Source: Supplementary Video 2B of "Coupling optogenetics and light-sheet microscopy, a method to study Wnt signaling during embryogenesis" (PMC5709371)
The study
The authors fuse Drosophila β-catenin (Armadillo, Arm) to the light-sensitive plant protein CRY2 and to mCherry, and use blue light during light-sheet imaging to study when and where Wnt signaling acts in living embryos.

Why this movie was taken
It is the blue-light condition, paired with a movie of the same genotype imaged without blue light. The embryo is an arm XM19 mutant (its own Arm lacks the C-terminus needed for transcriptional activation but keeps adhesion) that expresses Arm-CRY2-mCh. Red is mCherry, so it reports where the fusion protein is. Single panel, one embryo, long axis roughly vertical; which end is anterior is not labelled. According to the methods, the whole embryo received 488 nm and 561 nm light every 2.5 min, with z-stacks at 1 µm steps shown as maximum projections. The printed clock (hr:min) runs from 00:00 to 20:47. No scale bar is visible in the frames seen.

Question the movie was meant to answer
How is the fusion protein distributed over time, and how does the embryo develop, under repeated blue light?

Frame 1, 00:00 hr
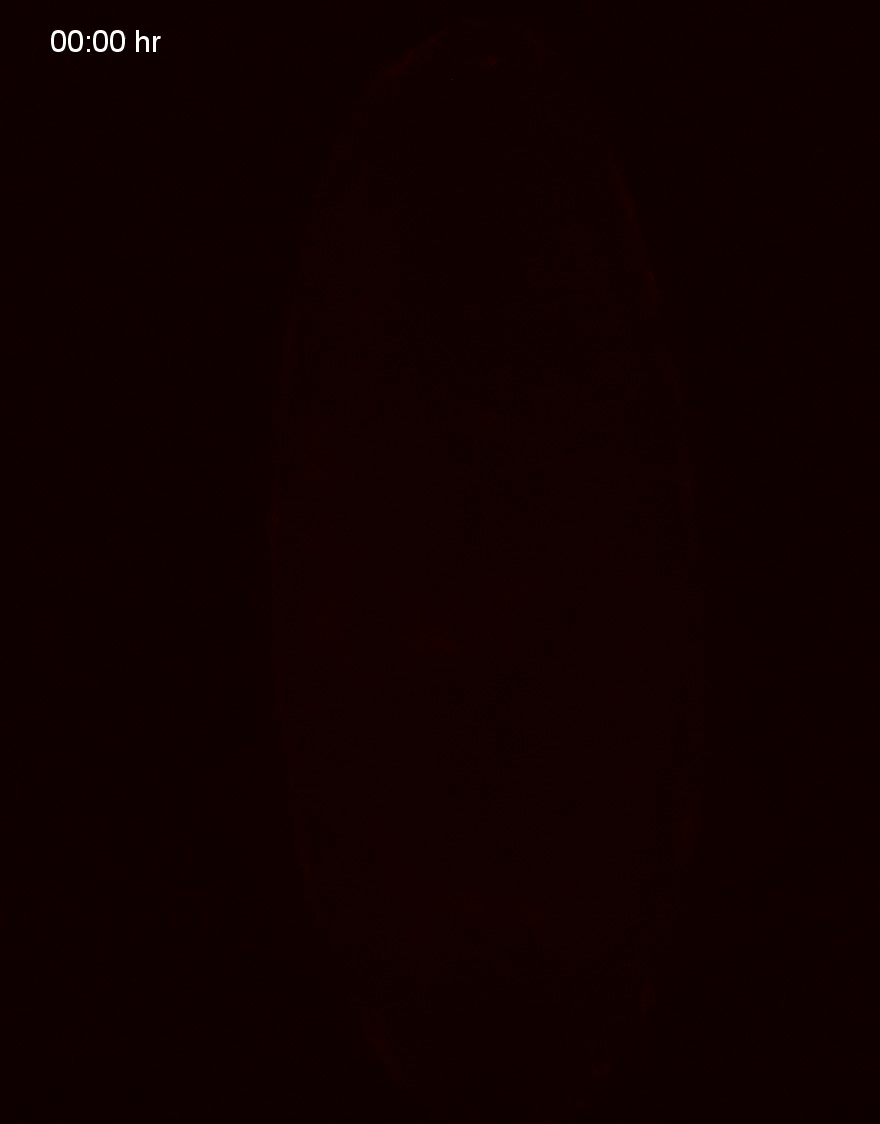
Β-catenin (Armadillo, Arm) does two jobs in the fly embryo. At adherens junctions it links E-cadherin to α-catenin and actin. In the cytoplasm, the Axin/APC/GSK3 complex marks it for destruction unless Wingless, the fly Wnt, stabilises it, letting it enter nuclei and activate target genes with TCF. In the epidermis that output patterns each segment. This embryo's own XM19 Arm can hold cells together but cannot activate transcription properly, so signaling should depend largely on the Arm-CRY2-mCherry fusion. Blue light makes CRY2 oligomerise within seconds, and the clusters fall apart over minutes in the dark; pulses every 2.5 min should therefore keep much of the fusion clustered. The authors report that this clustering inhibits Wnt signaling; the movie asks where the protein goes and how the embryo develops meanwhile.

At the start, the embryo has accumulated very little detectable fusion: even brightened tenfold, it shows only a faint haze, a broken rim and a few weak patches inside. No cell outlines, nuclei or segments are resolved, so junctional Arm cannot be seen. Expression has probably barely begun, consistent with an early embryo, but stage and orientation stay uncertain. The rim and patches may be eggshell and yolk autofluorescence, and should not be read as CRY2 clusters.

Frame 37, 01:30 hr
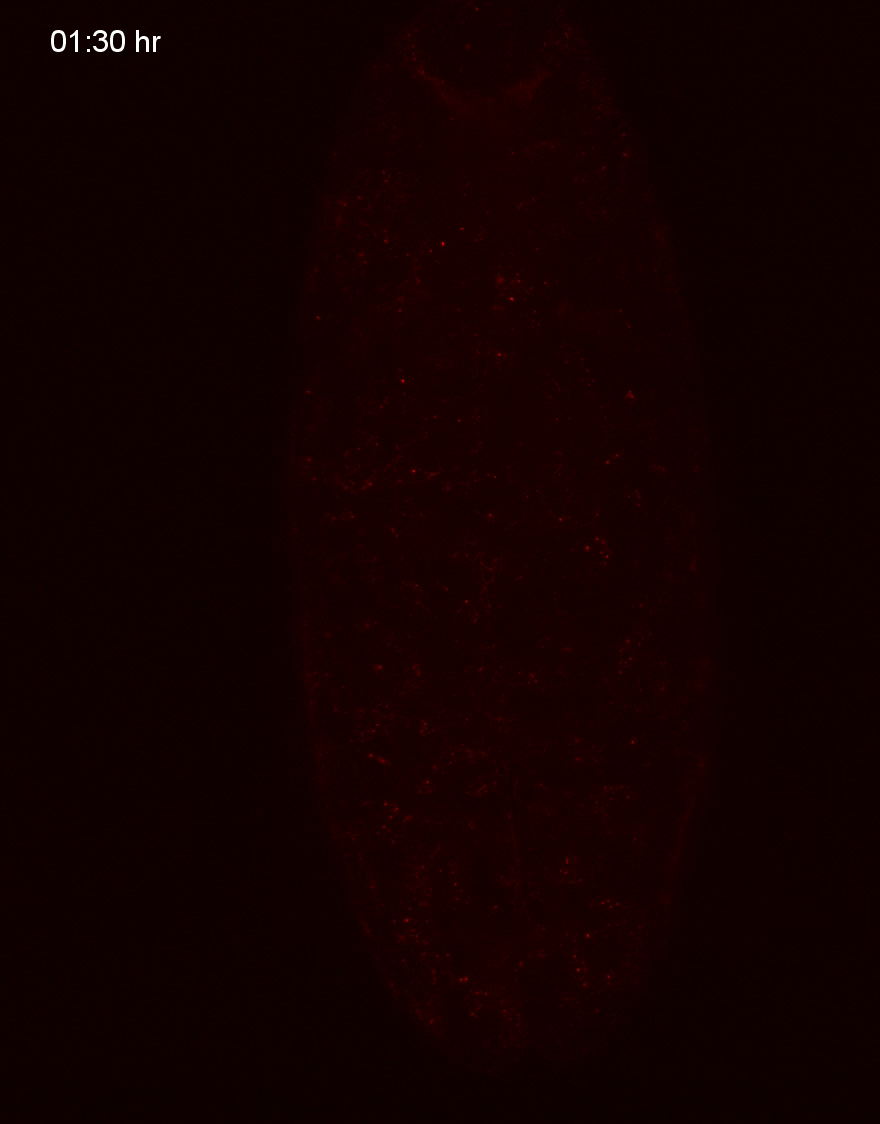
The embryo has begun to accumulate Arm-CRY2-mCherry, and much of what can be resolved is in puncta. Fusion signal stays near background until about 00:45; the first specks appear by 01:00, then multiply and brighten along the whole embryo. The diffuse signal rises too, so this is mainly new protein and maturing mCherry, not just redistribution of an existing pool. The initial rim and patches had already faded, which fits bleaching autofluorescence.

Puncta under repeated blue light fit CRY2 oligomers, and the companion embryo of this genotype kept without blue light stays smooth in its first hours. Some puncta form short chains, perhaps along cell borders, so the oligomers may be seeded on junctions or vesicles. Puncta alone do not show that Wnt output is blocked.

Tissue is also folding: a band near one pole deepens from a V at 01:15 to a bowl at 01:30, and a thin slit with signal along its edges runs on the midline toward a notch at the opposite pole. No broad ventral furrow is closing along the trunk, so this looks more like an embryo with its germband already extended and its head beginning to fold than like gastrulation, though the stage is a guess. Adhesion supports morphogenesis so far.

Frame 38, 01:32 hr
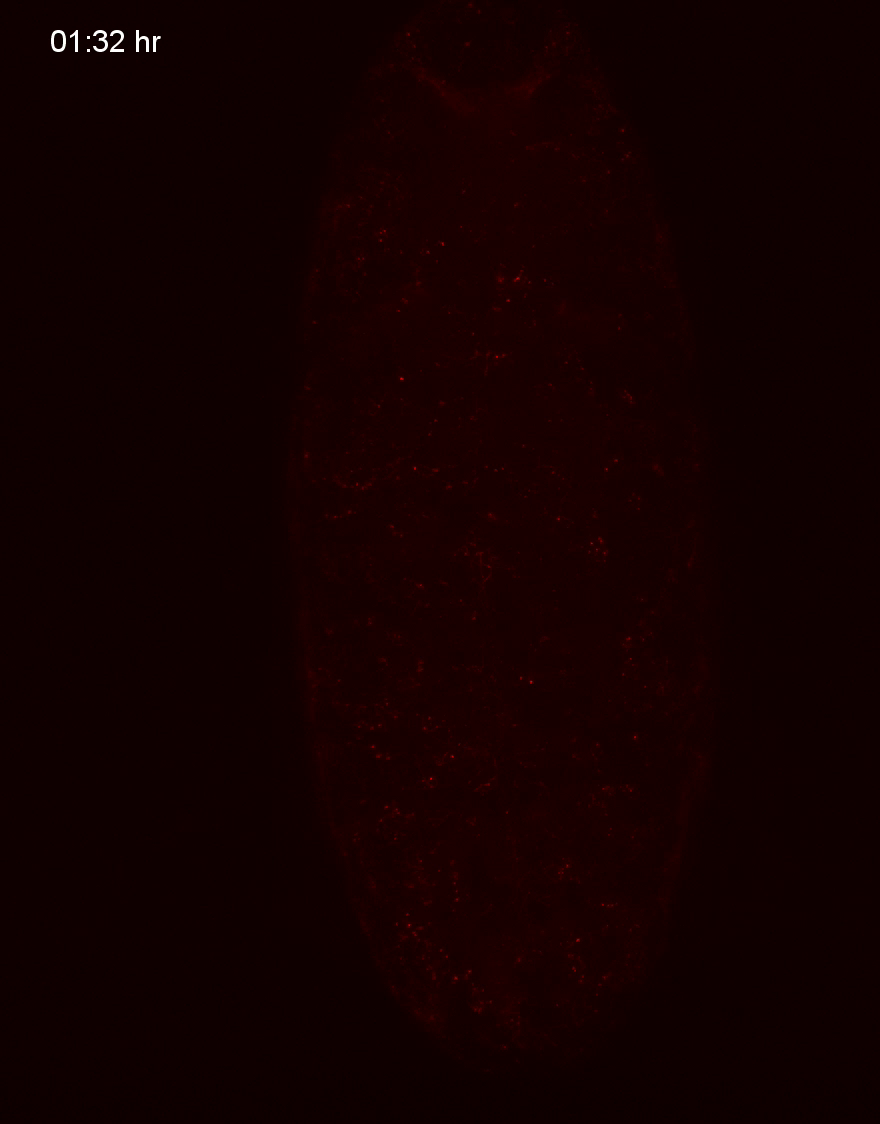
The embryo changes little over this single imaging cycle, but the persistence of its puncta is informative. About half of the brightest Arm-CRY2-mCherry spots have a partner at the same place one cycle later, against roughly one in eight expected by chance; they include the loose groups along one flank and the short beaded rows nearer the pole opposite the bowl-shaped fold. Other spots brighten, fade or move, and total signal climbs by only a few percent, in line with the slow accumulation of new protein.

Free cytoplasmic particles could wander noticeably in about 2.5 minutes, so the stable arrangements suggest that many clusters are held in place or confined within cells. The beaded rows could be fusion attached to cadherin along cell borders, though no complete outlines are resolved. Since CRY2 oligomers take minutes to dissociate in other work, each pulse probably renews clusters before they fully disperse; this interval cannot distinguish that from light-independent junctional or vesicular puncta.

The polar fold persists. The midline slit is harder to see, but one faint frame cannot show that it is closing.

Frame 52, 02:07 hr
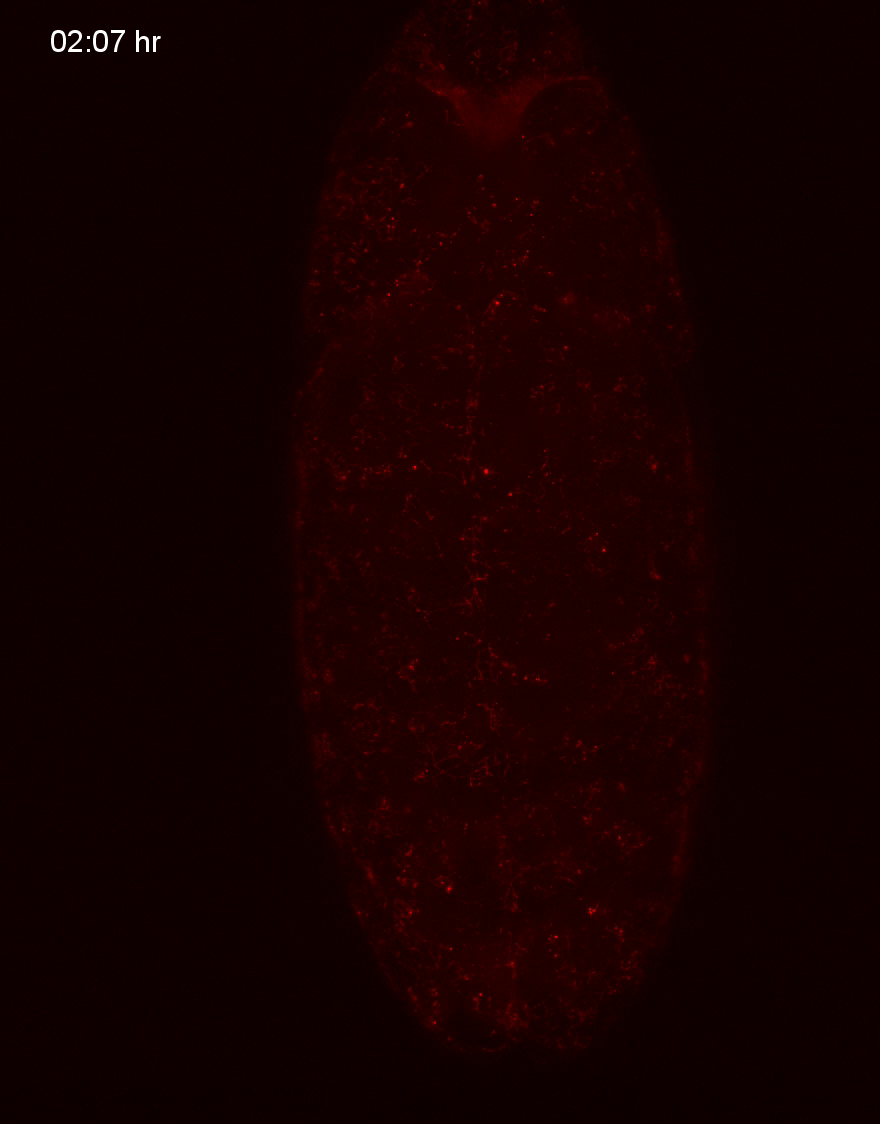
The embryo keeps building up Arm-CRY2-mCherry, and more of the clusters now mark tissue architecture. Puncta and diffuse signal rise gradually. The clearest new pattern is a beaded seam along the midline, patchy around 01:50 and nearly continuous through mid-embryo by 02:02. Short chains and partial loops nearby strengthen the idea that much of the fusion sits at cell borders, where cadherin would hold it, though vesicles remain possible.

The seam could be the ventral midline, where ectoderm meets after mesoderm internalises. A faint transverse arc, with a dent in the flanks at the same level, lies about a third of the way from the polar fold. It is probably a boundary between head (gnathal) segments of an extended germband, which would make that end anterior, but this is a guess. The cephalic furrow is less likely: in other work that fold belongs to gastrulation and unfolds without trace (PMC12527948), and no gastrulation movement is seen here. The polar fold itself narrows from a bowl into a deeper wedge beside a domed shoulder, perhaps as foregut tissue sinks inward.

Morphogenesis therefore continues under blue light, consistent with retained adhesion. No nuclear accumulation is resolved, but dense puncta could hide it, so Wnt output remains untested here.

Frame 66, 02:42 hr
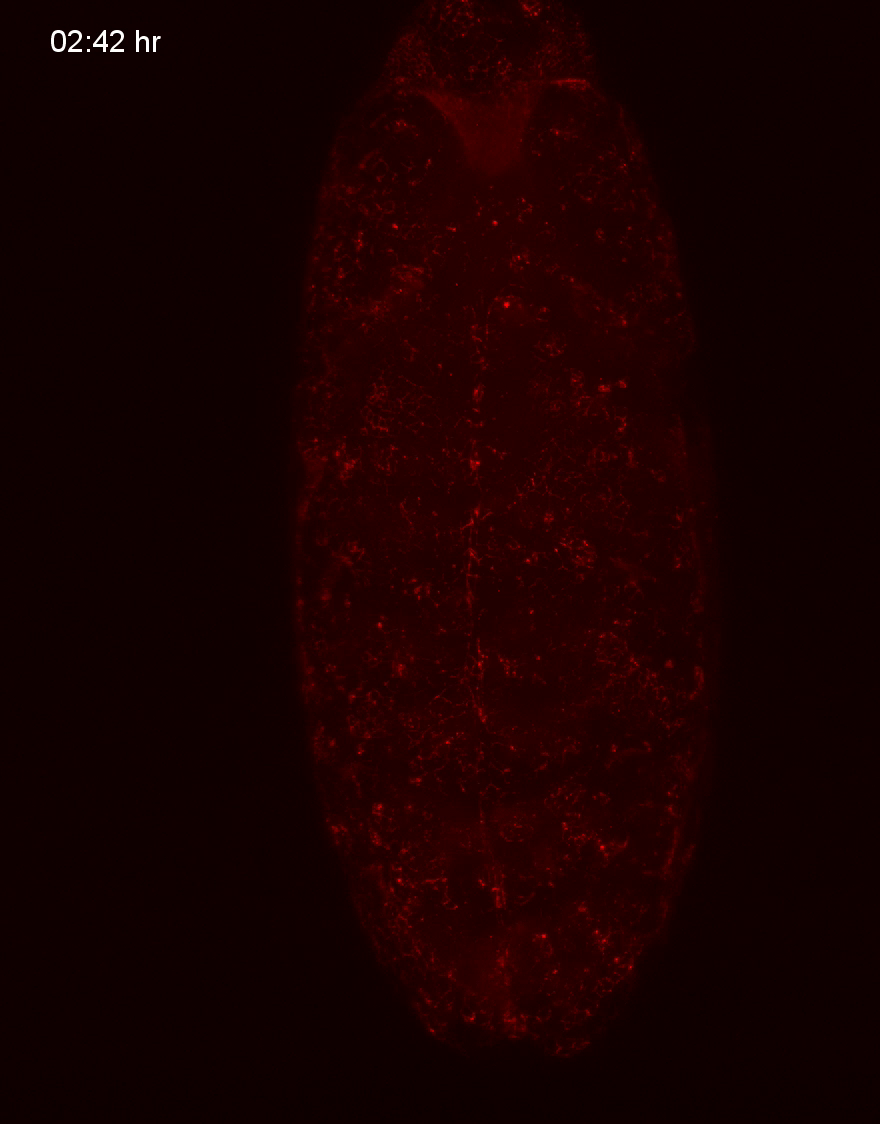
The ectoderm is assembling more Arm-CRY2-mCherry into cell borders, with the midline changing most clearly. Between about 02:17 and 02:27 its seam resolves in places into two closely spaced beaded tracks joined by short rungs, as if a narrow cell row lay between two borders. By 02:42 it is straighter and, through mid-embryo, mostly a single line. If this is the ventral midline, mesectoderm cells are probably aligning and narrowing there, though a shifted projection depth could also merge the tracks.

Elsewhere, isolated dots increasingly give way to fine chains and small loops as signal rises. Border location does not make these patterns independent of light: in the companion wild-type embryo overexpressing the fusion, bright border nets and puncta sharpen within about ten minutes of blue light and fade over about half an hour of dark. The nets here are therefore probably fusion that light clusters on top of its junctional sites, rather than free cytoplasmic aggregates. Compact looped patches beside the midline could be cells constricting or dividing, or neuroblasts leaving the epithelium.

The polar wedge deepens further, its interior diffuse and puncta-poor. Morphogenesis continues under blue light, but these frames still do not report Wnt output.

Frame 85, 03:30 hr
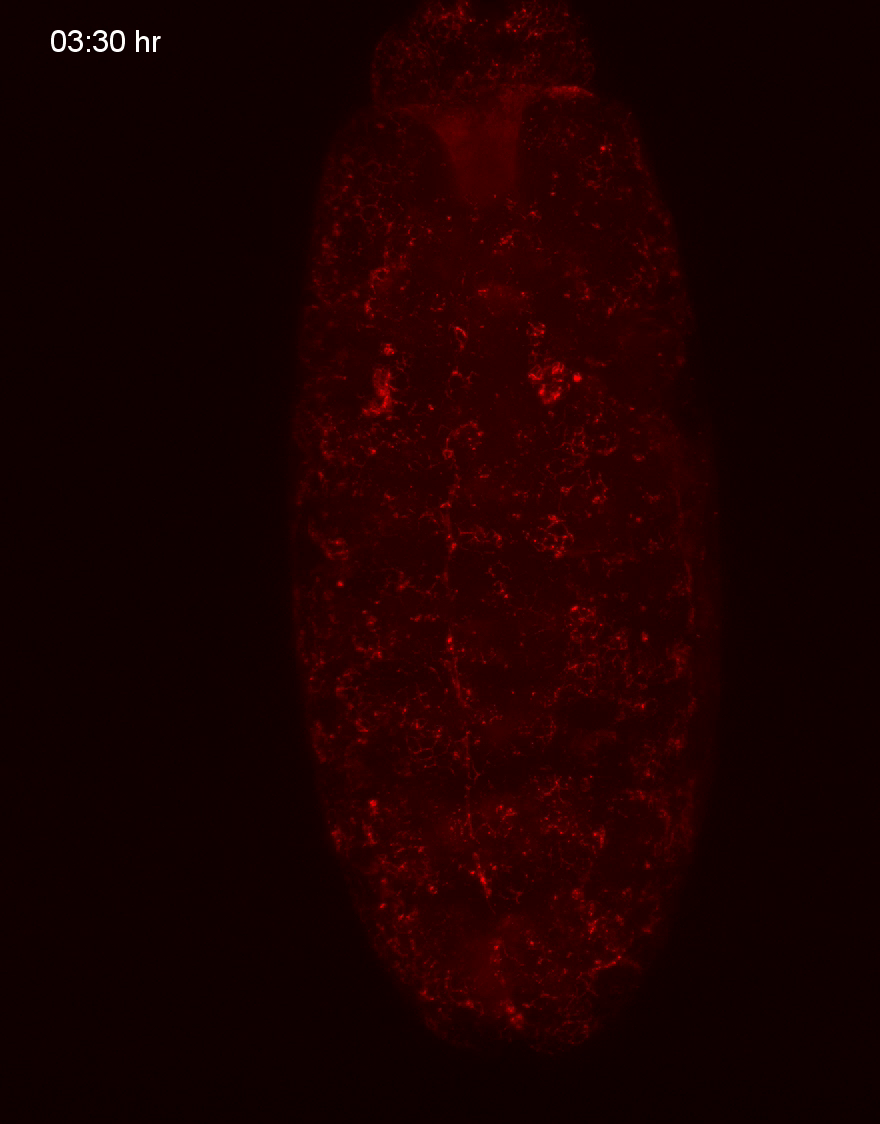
The embryo now appears to be constricting paired epithelial placodes, probably the salivary gland primordia. On either side of the midline, about a third of the way from the wedge-bearing pole, a broad fine net of Arm-CRY2-mCherry borders at 02:57 tightens into a dense, bright patch, fastest around 03:05 to 03:15. In other work, gland cells shrink their apices with actomyosin before invaginating, which crowds junctional Arm. Sinking is not resolved here.

Salivary placodes lie ventrally in the labial region, so this pair supports a ventral view with the wedge end anterior and the wedge as probable stomodeum. For these patches, placode constriction is now more likely than the divisions or departing neuroblasts I suggested earlier.

The midline seam becomes bent and broken, with a hooked loop by 03:30, perhaps as midline cells rearrange or the surface moves. The stomodeal wedge deepens and squares off. Adhesion thus still supports coordinated shape change under blue light; Wnt output remains unmeasured.

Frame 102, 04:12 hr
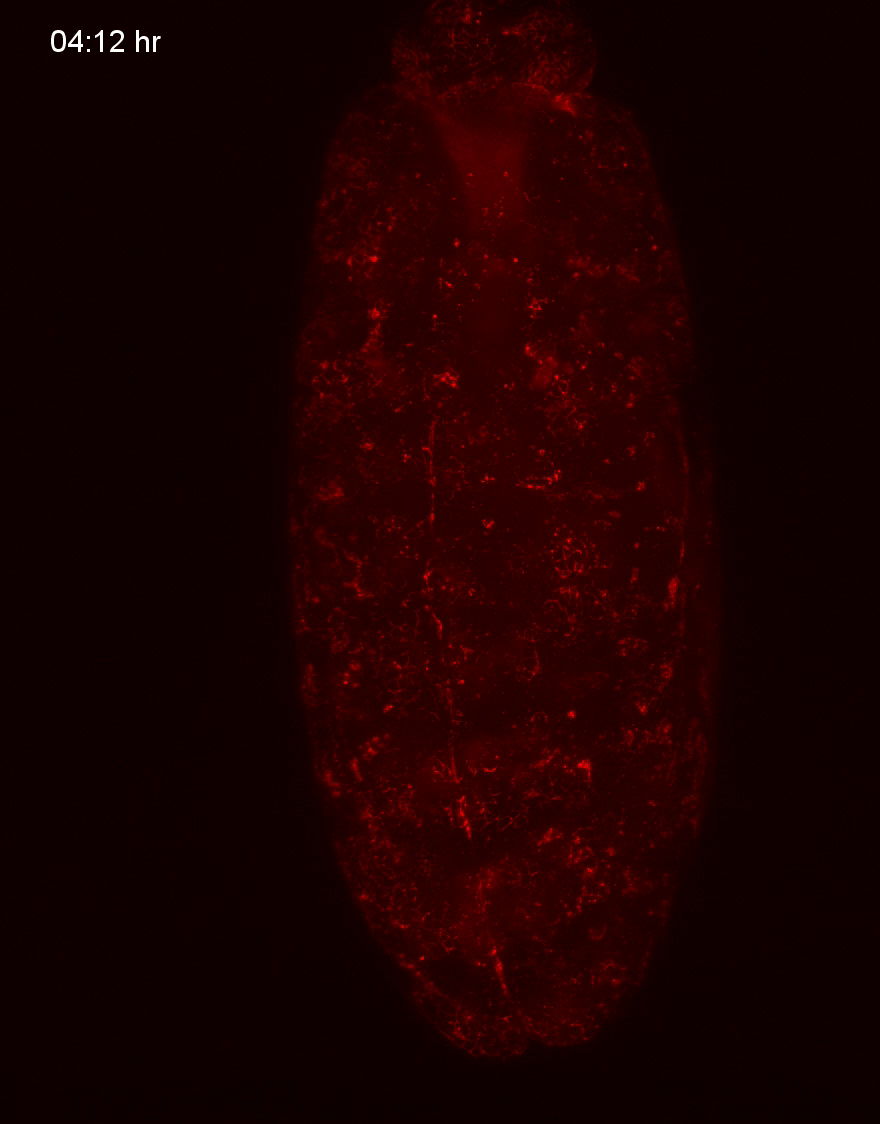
The salivary placodes are probably sinking inward. Their dense patches of crowded borders shrink from about 03:45, and by 03:57 they have become narrow streaks, each trailing a soft haze toward the posterior. By 04:12 the sharp part is much reduced. In other work the gland tube invaginates from the placode's posterior side, which fits, though a surface projection cannot show depth directly.

The trunk ectoderm is also moving: the midline seam's posterior tip and neighbouring loops of junctional Arm-CRY2-mCherry shift anteriorly, and finely netted tissue fills the posterior pole in two lobes, with a midline streak and a curved groove nearby. This could be early germband retraction, bringing dorsal tissue round the pole, but local folding or a slight roll remains possible.

The seam re-forms as a long, gently curved line by 04:05, so its earlier breakage was not lasting damage. Junctions still support morphogenesis; Wnt output is not reported here.

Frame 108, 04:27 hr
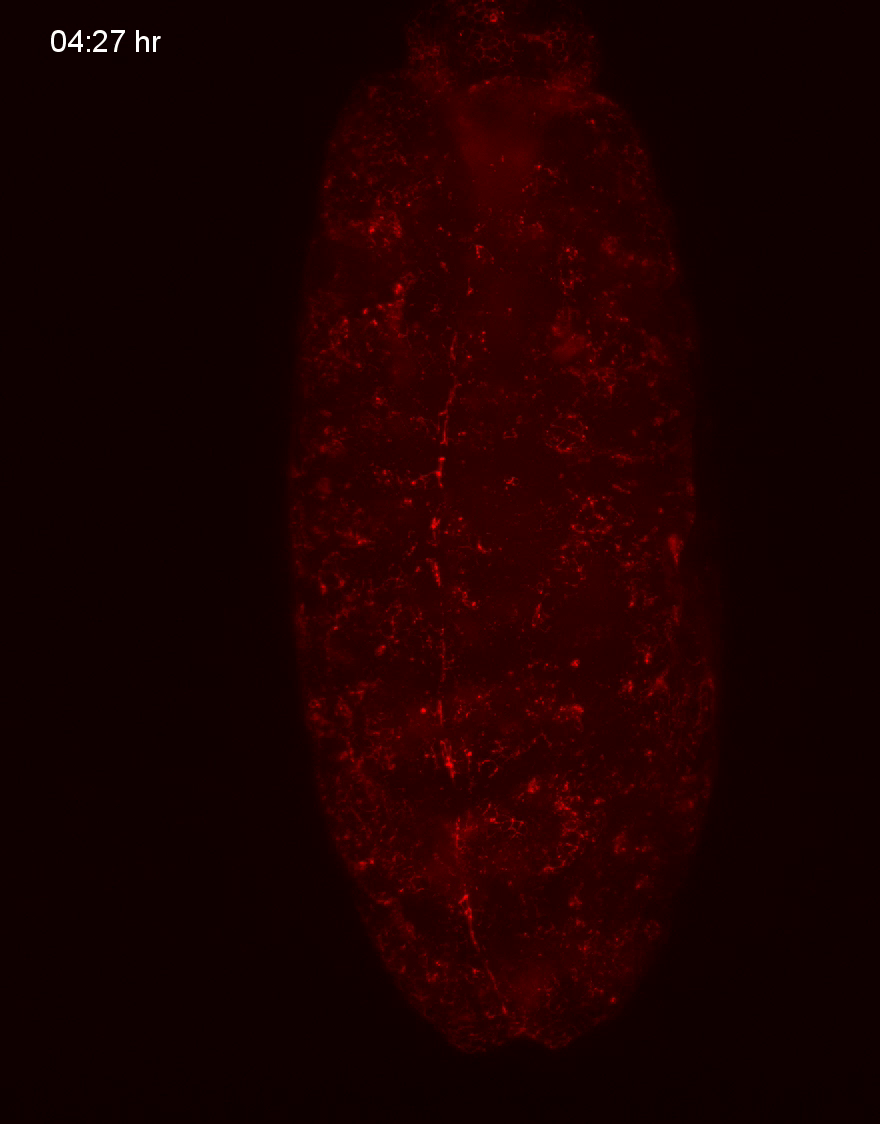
The germband is probably retracting, which strengthens my earlier tentative reading. The posterior seam of junctional Arm-CRY2-mCherry and its neighbouring loops keep sliding anteriorly, while the isolated streak near the pole lengthens and lines up with them. By 04:25 to 04:27 a nearly continuous chain of midline borders reaches the notch at the posterior pole, so the streak was probably the midline of more posterior segments being carried round from the dorsal side. The curved groove there has faded into finely netted ectoderm.

Trunk landmarks and the salivary patches move forward less than this posterior tissue, which argues against drift of the whole embryo. A small sideways shift of the anterior patches suggests a slight roll as well. In other work, retraction depends on amnioserosa and cell shape change in the germband; neither can be resolved here.

The seam also extends anteriorly, toward the stomodeum, though a change in projected depth could contribute. The midline therefore stays coherent while the tissue moves, consistent with working adhesion; nothing here reads out Wnt activity.

